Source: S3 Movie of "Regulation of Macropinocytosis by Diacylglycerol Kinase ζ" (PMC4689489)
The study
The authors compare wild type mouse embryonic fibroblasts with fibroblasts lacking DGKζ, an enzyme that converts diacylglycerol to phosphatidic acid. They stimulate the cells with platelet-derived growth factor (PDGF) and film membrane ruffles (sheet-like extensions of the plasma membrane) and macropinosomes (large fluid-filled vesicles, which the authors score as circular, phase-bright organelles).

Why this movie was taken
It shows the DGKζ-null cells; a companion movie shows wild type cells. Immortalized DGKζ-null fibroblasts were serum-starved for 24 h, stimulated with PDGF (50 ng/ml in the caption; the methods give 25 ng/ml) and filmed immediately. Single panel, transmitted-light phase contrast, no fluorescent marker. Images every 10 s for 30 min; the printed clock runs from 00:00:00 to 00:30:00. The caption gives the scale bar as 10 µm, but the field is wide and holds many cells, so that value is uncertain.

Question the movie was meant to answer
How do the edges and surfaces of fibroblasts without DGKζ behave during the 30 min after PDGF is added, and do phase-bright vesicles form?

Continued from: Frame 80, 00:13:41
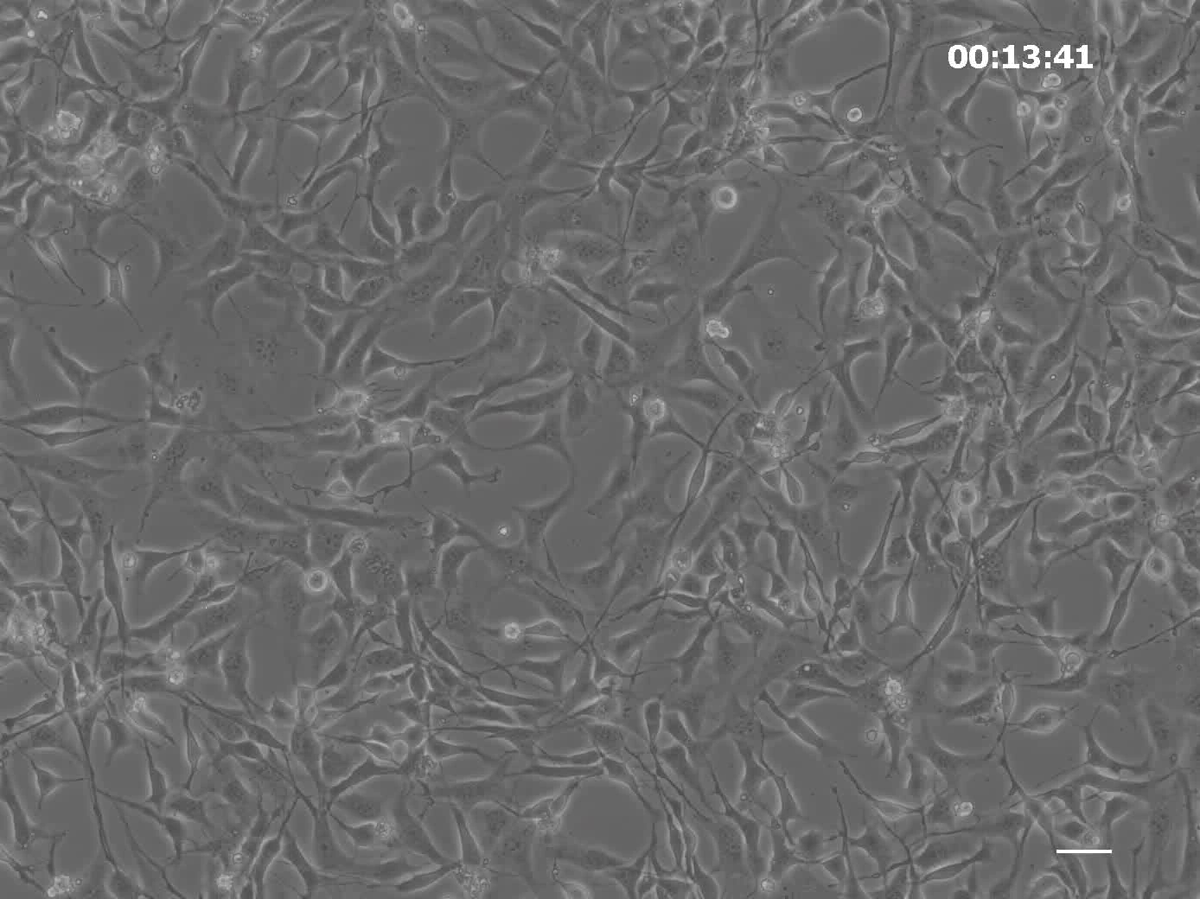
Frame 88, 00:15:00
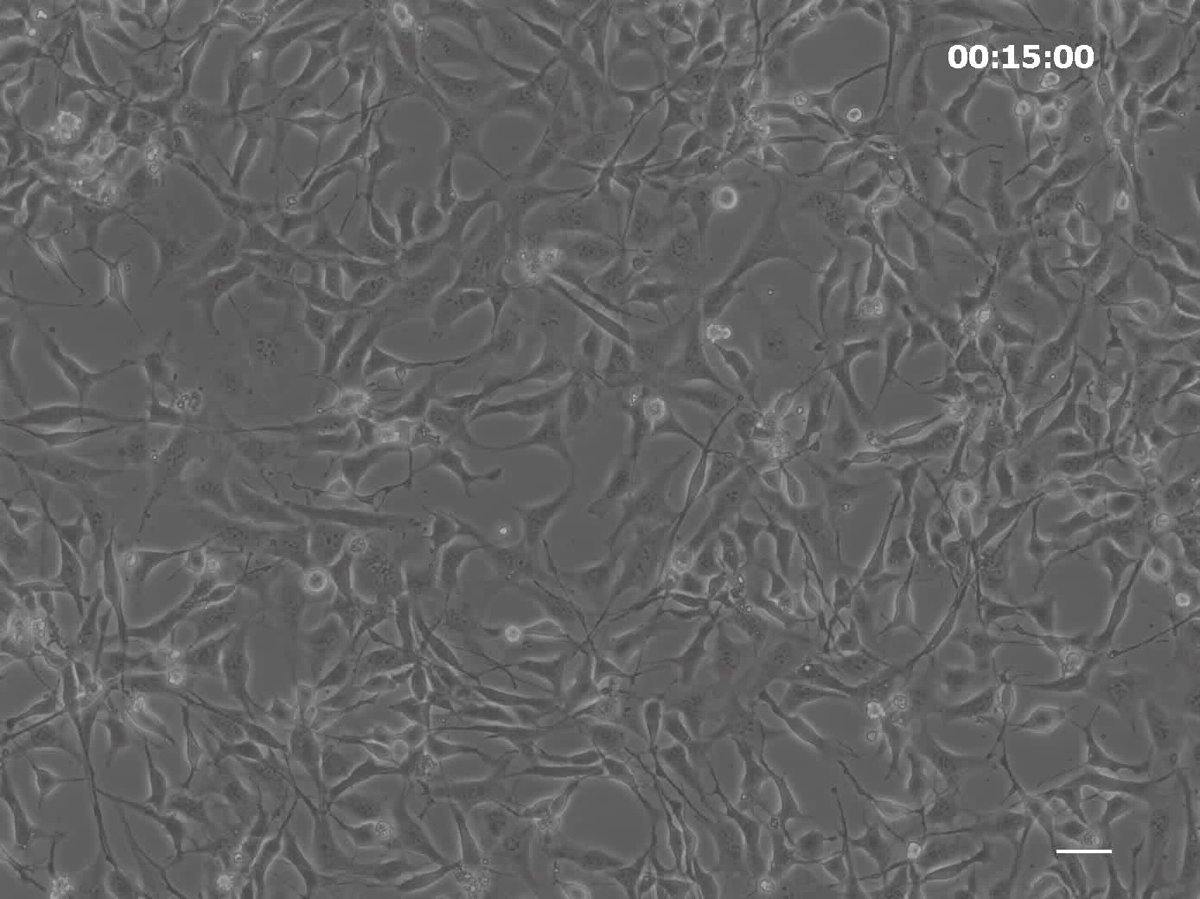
The DGKζ-null fibroblasts reach the halfway point with no new ruffle, but one of them is visibly dividing. The plump cell that had begun to pinch now narrows further, and a bright boundary appears between its two halves, each still holding one bar-like structure. Actomyosin contraction of this kind is normal in cytokinesis, so the furrow probably works without DGKζ. The chromosomes are inferred from shape, as nothing labels DNA.

The flat cell drawing in beside a rounded neighbour brightens and keeps its bleb-like bulges. In the spindle that ruffled earlier, the single bright vesicle persists without new folds.

Loose material moves in bursts, which suggests attachments that hold and then give way. The granular clump beside the gap slips mainly between 13:50 and 14:11, then barely creeps, leaving the ringed body behind on the cell below. A nearby clump stays put until about 14:11, then slides just over one scale-bar length. A bright sphere enters by 14:50 and moves the same way. Medium flow acting on weakly adherent, probably dying cells explains this better than crawling.

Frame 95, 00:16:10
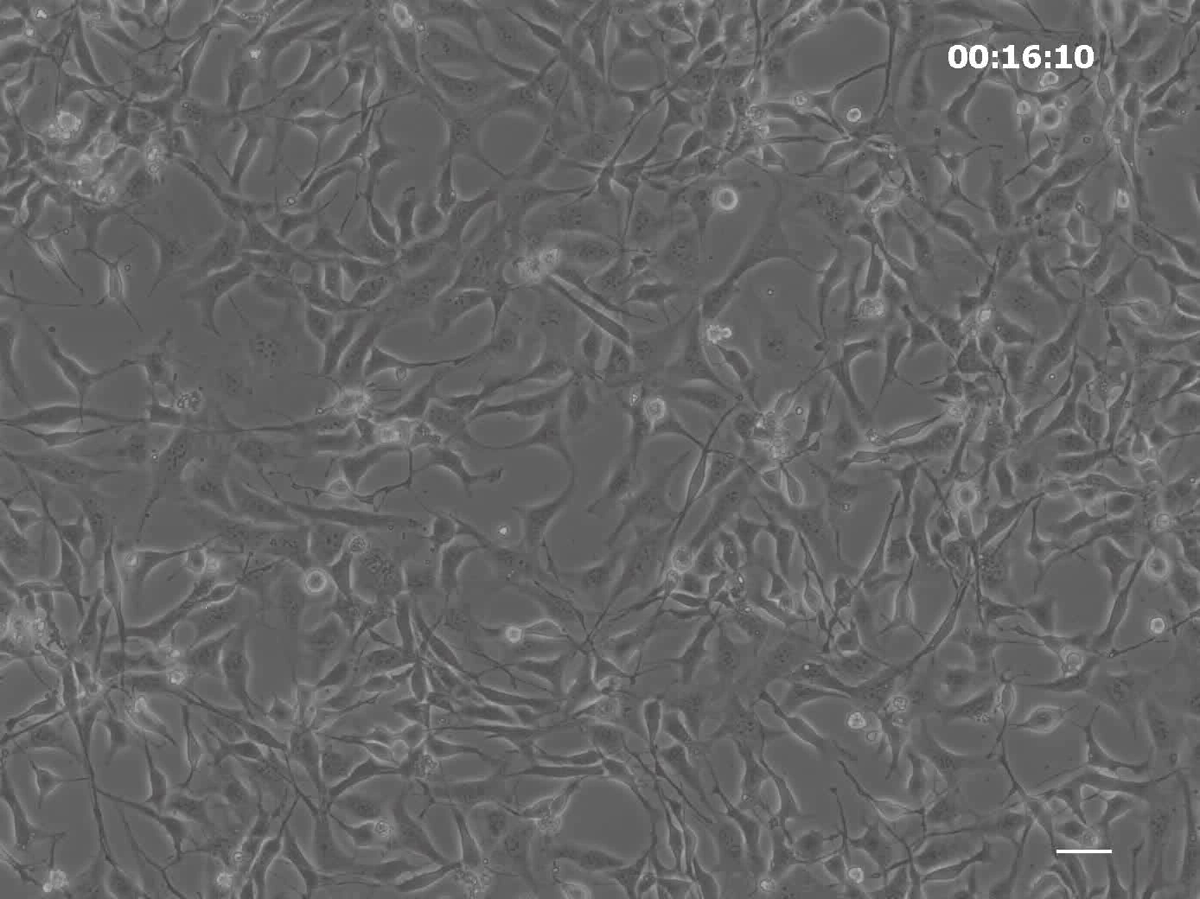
The dividing DGKζ-null cell has now all but split. By 16:10 a continuous bright boundary separates its two halves, and the bar-like structures fade as each half darkens, as expected if the chromosomes are decondensing and the daughters flattening. Nothing here distinguishes closure of the furrow from final abscission. Its neighbours make no visible ruffle, and the single bright vesicle in the spindle that ruffled earlier persists.

A minority of other cells continue to draw in slowly. The flat cell beside a rounded neighbour stays knobbly and bright, and the star-shaped cell beside the large gap has a narrower, brighter body than at the start. Net edge movement in these cells is inward.

Weakly held bodies move too. The bright sphere that had just entered slides toward a gap until about 15:50, then almost stops. The granular clump does the reverse: it holds nearly still until 15:50, then slips toward a neighbouring gap, leaving the ringed body and the cell beneath unmoved. They share a direction but not a timing, so steady medium flow probably pushes both, while separate adhesions decide when each goes.

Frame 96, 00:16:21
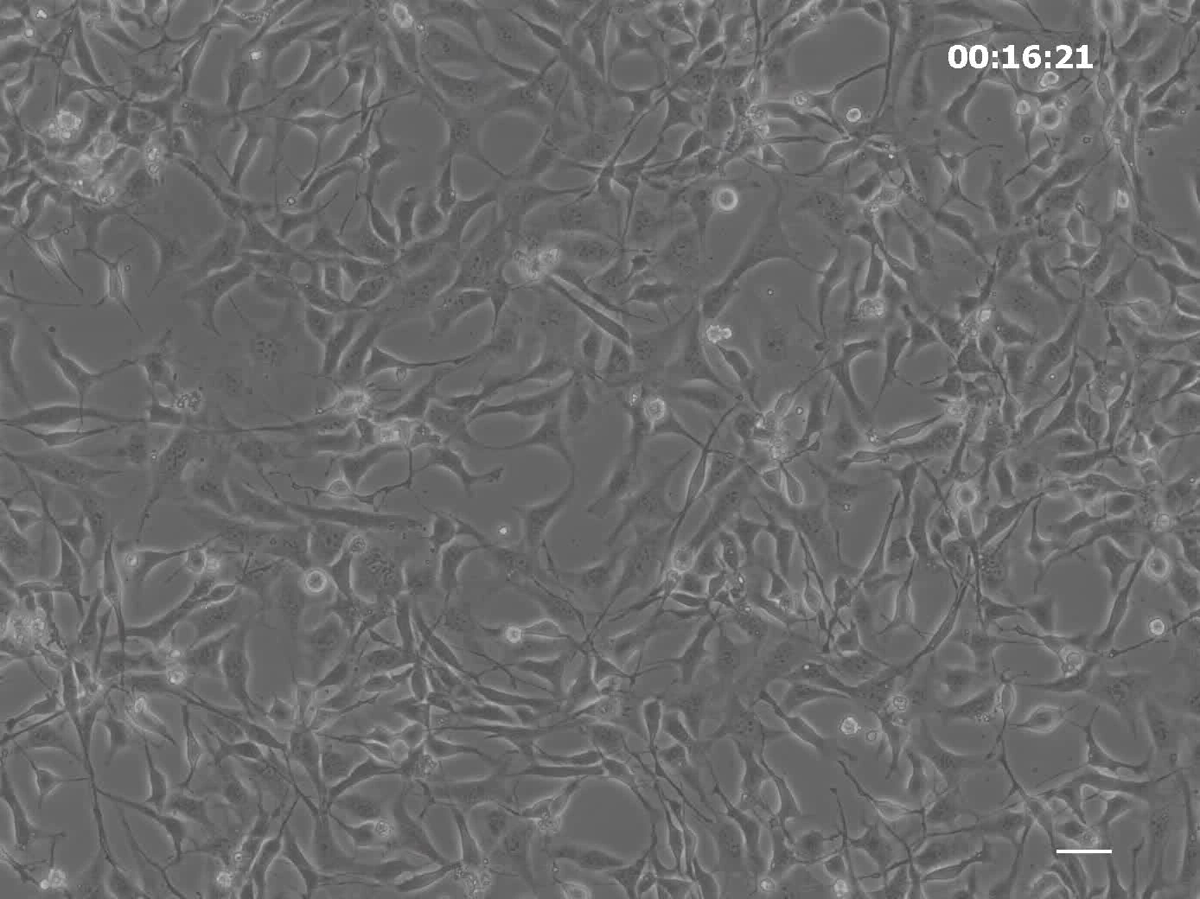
The attached DGKζ-null fibroblasts again show no visible PDGF response over these 10 seconds. Their tapering processes and inward-bowed margins match between frames, and I can resolve no ruffle or new phase-bright vesicle. So short an interval adds little on whether Rac activation is limiting.

The granular clump keeps travelling after its release, slipping roughly a sixth of the scale bar further out over the neighbouring gap. It keeps a compact, lumpy outline, while the ringed body and the spindle cells bordering the gap stay put. Its weak hold on the layer has probably given way, leaving medium flow to push or roll it. An attached fibroblast would be expected to spread or extend a process before moving, and none is seen, so a loose, probably dying cell or debris remains the better reading.

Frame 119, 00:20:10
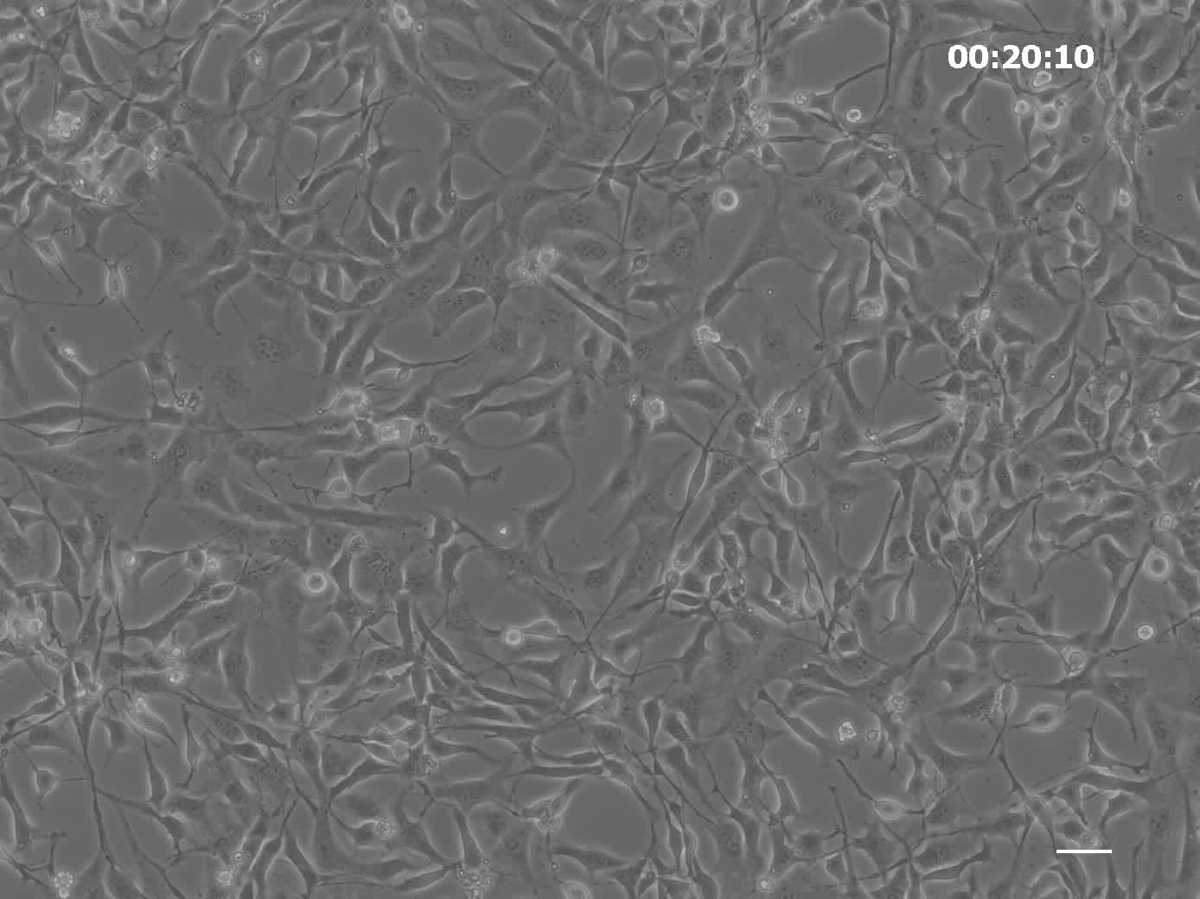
The DGKζ-null fibroblasts pass twenty minutes of PDGF with no new ruffling, but the layer is not static. The two probable daughter cells have darkened and flattened apart. A second division may be starting: a haloed, rounded cell among the spindles lengthens from about 19:00, as mitotic cells do when their chromosomes separate. A dark spindle near the layer's edge begins to shorten and gain a halo, and the star-shaped cell beside the large gap grows narrower and brighter, so some attached cells are retracting. In other fibroblasts PDGF dorsal ruffles resolve within about 15 minutes (PMC7653911), so a strong late response is becoming less likely. The one bright vesicle in the cell that ruffled remains.

Weakly held bodies still move and catch separately. The granular clump and the bright sphere each slip slightly, then stop by about 17:00, so the clump had not lost its hold for good, as I suggested at 16:21. Yet between 18:51 and 20:10 another rounded body slides two scale-bar lengths across a gap onto the star-shaped cell. This bright arrival should not be scored as a macropinosome.

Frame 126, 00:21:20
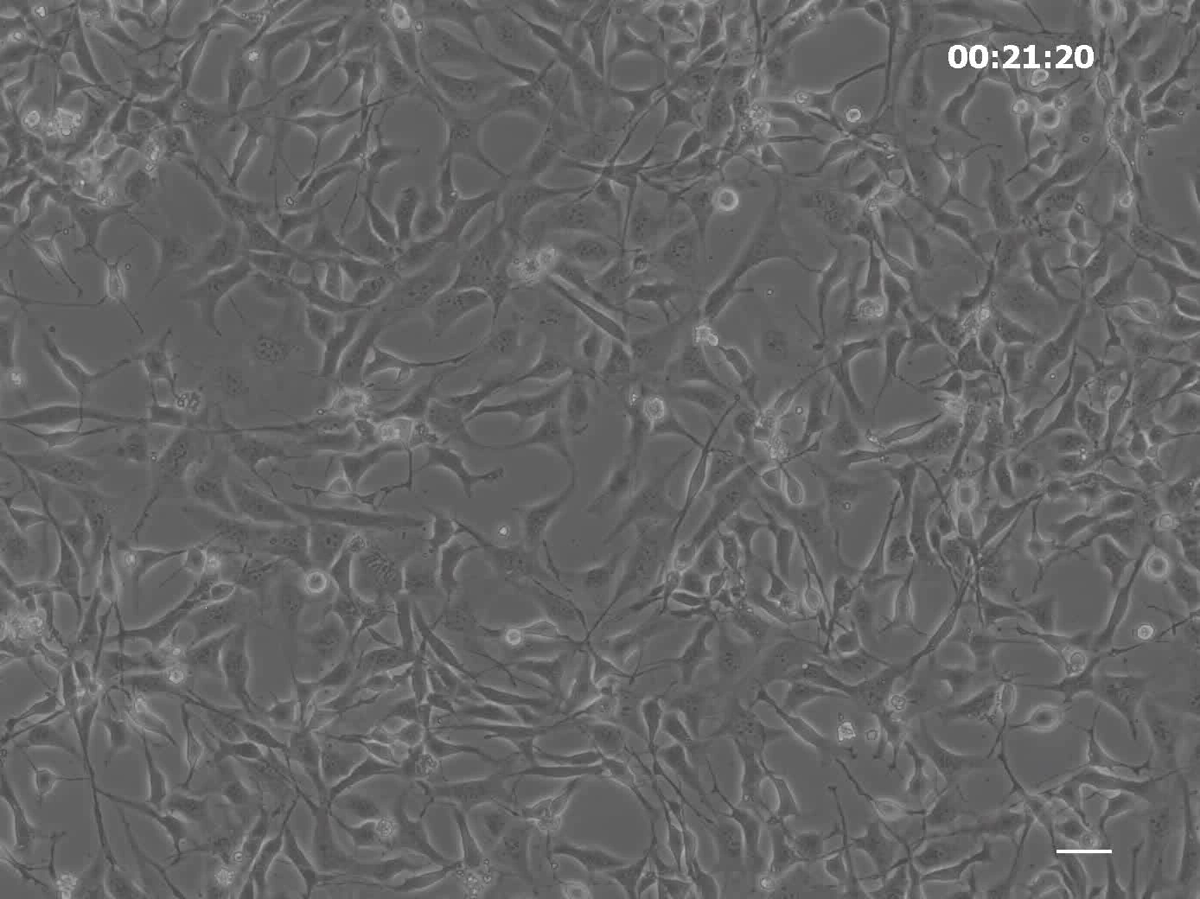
A second DGKζ-null cell is probably in anaphase at 21:20. The haloed, rounded cell among the spindles lengthens over these 70 seconds and its dark interior stretches along the same axis, as expected when two chromosome sets move apart. Around it, most cells keep tapering processes and inward-bowed margins, and I can resolve no new ruffle. This extends the muted PDGF response, although the movie alone cannot tie it to DGKζ loss.

The bright body on the star-shaped cell proves to be only passing over it. It slides off within about 20 seconds, covers roughly one scale-bar length in all, and stops by 20:50 near a cell across the gap. The star-shaped cell keeps its arms throughout, so the body was neither a dorsal ruffle nor a vesicle inside it. Medium flow probably carried it until it caught again.

By 20:50 a ringed, bright body also appears beside an existing bright clump, then holds still. It arrives at full size in under 20 seconds with no preceding ruffle, so a loose rounded cell or debris drifting in is likelier than a new macropinosome.

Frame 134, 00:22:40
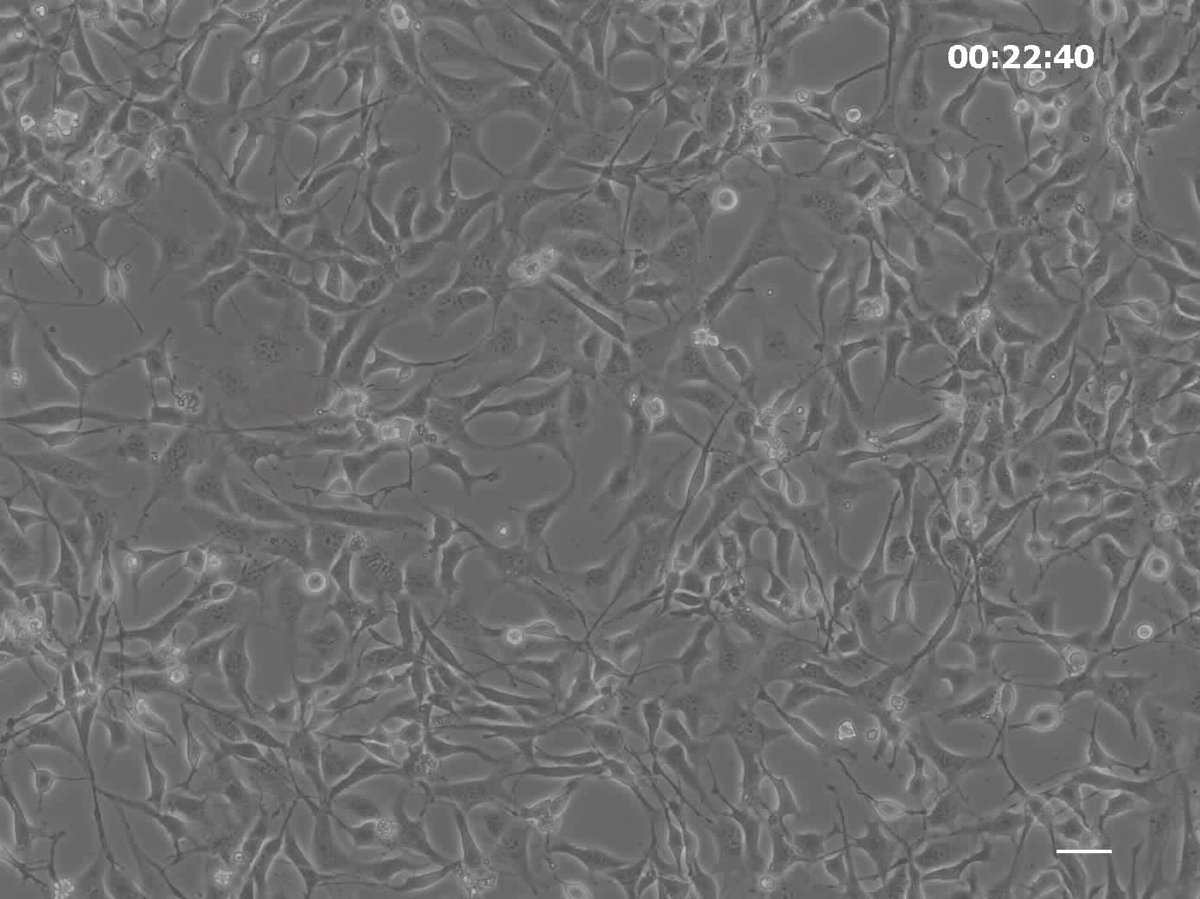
The elongated, probably mitotic DGKζ-null cell stretches further by 22:40, while its neighbours show no ruffle or new phase-bright vesicle traceable to one. Its interior now looks like a long, dark column inside a bright halo. Most other margins stay bowed inward around the same gaps, apart from slow drawing-in: the dark spindle near the layer's edge is now oval and haloed. This extends the muted PDGF response, but brief dorsal folds could still be missed.

The clearest movement is a small granular cluster crossing the crowded cell layer. It glides about two and a half scale-bar lengths in 80 seconds, fairly steadily, while the fibroblasts beneath keep their outlines. Even if the bar is only 10 µm, that is close to 20 µm per minute, far above the roughly 1 µm per minute or less at which fibroblasts usually crawl. It ends beside the elongated cell, where its bright beads could be mistaken for that cell's vesicles. It also crosses cell boundaries, which a macropinosome inside one cell would not do. Medium flow probably carries it as debris or a dying-cell fragment.

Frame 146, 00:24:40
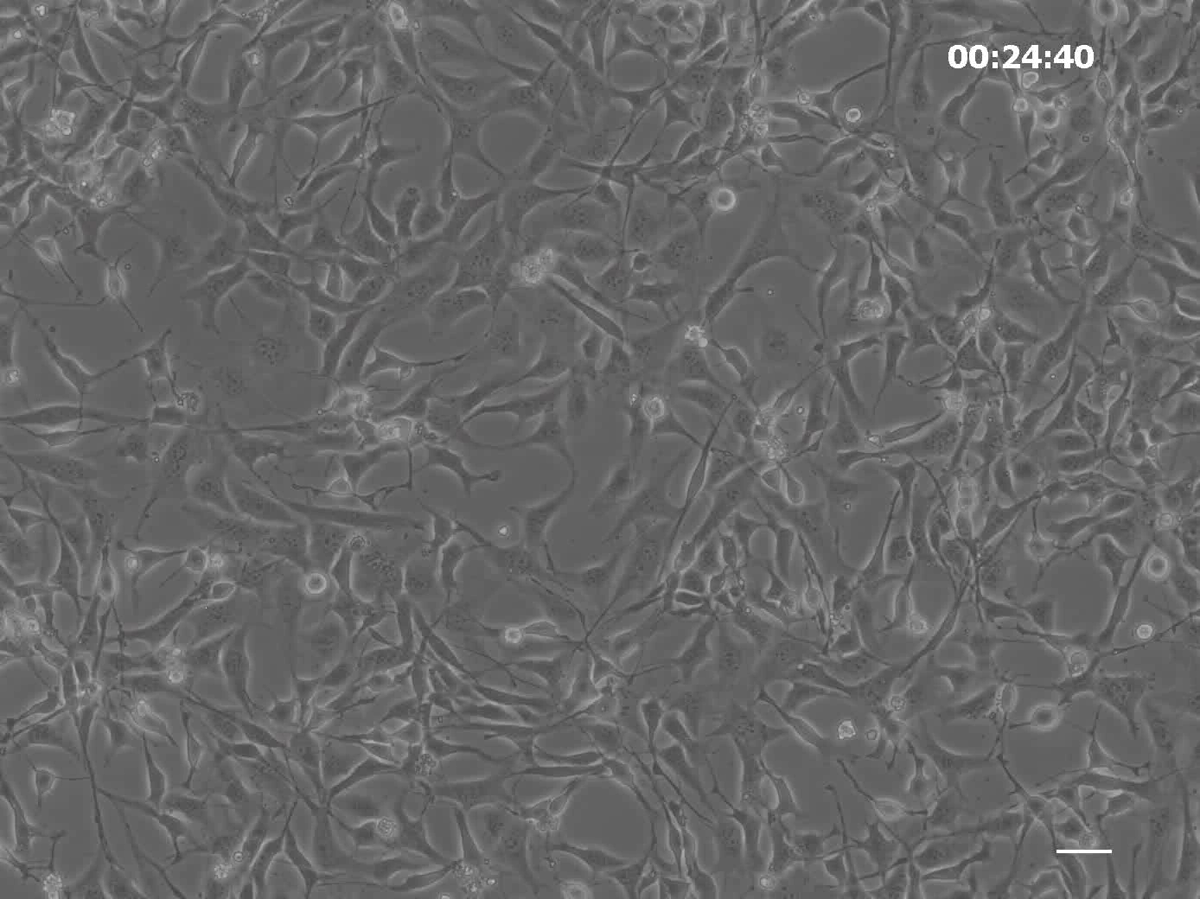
The second probable mitotic DGKζ-null cell pinches in two. Its elongated dark interior divides into two stacked lobes by about 24:00, and a bright boundary lies between them at 24:40. Cytokinesis needs a contractile furrow, so actomyosin in this cell is working while PDGF-driven protrusion across the layer stays muted. I can resolve no new ruffle among the surrounding cells.

A bright body that ends up at the tip of a tapered cell could be mistaken for a new phase-bright macropinosome, but its history argues against that. It appears at 23:01 already full-sized and blurred over a neighbouring gap. It then slides more than one scale-bar length, slowing and sharpening until it stops by 24:00. It was probably a loose rounded or dying cell sinking through the medium until the tapered cell caught it. No ruffle came first, as a macropinosome would normally require.

The small granular cluster keeps gliding over cell boundaries, about three scale-bar lengths in two minutes, without catching. This again fits shared medium flow with different adhesion to the layer.

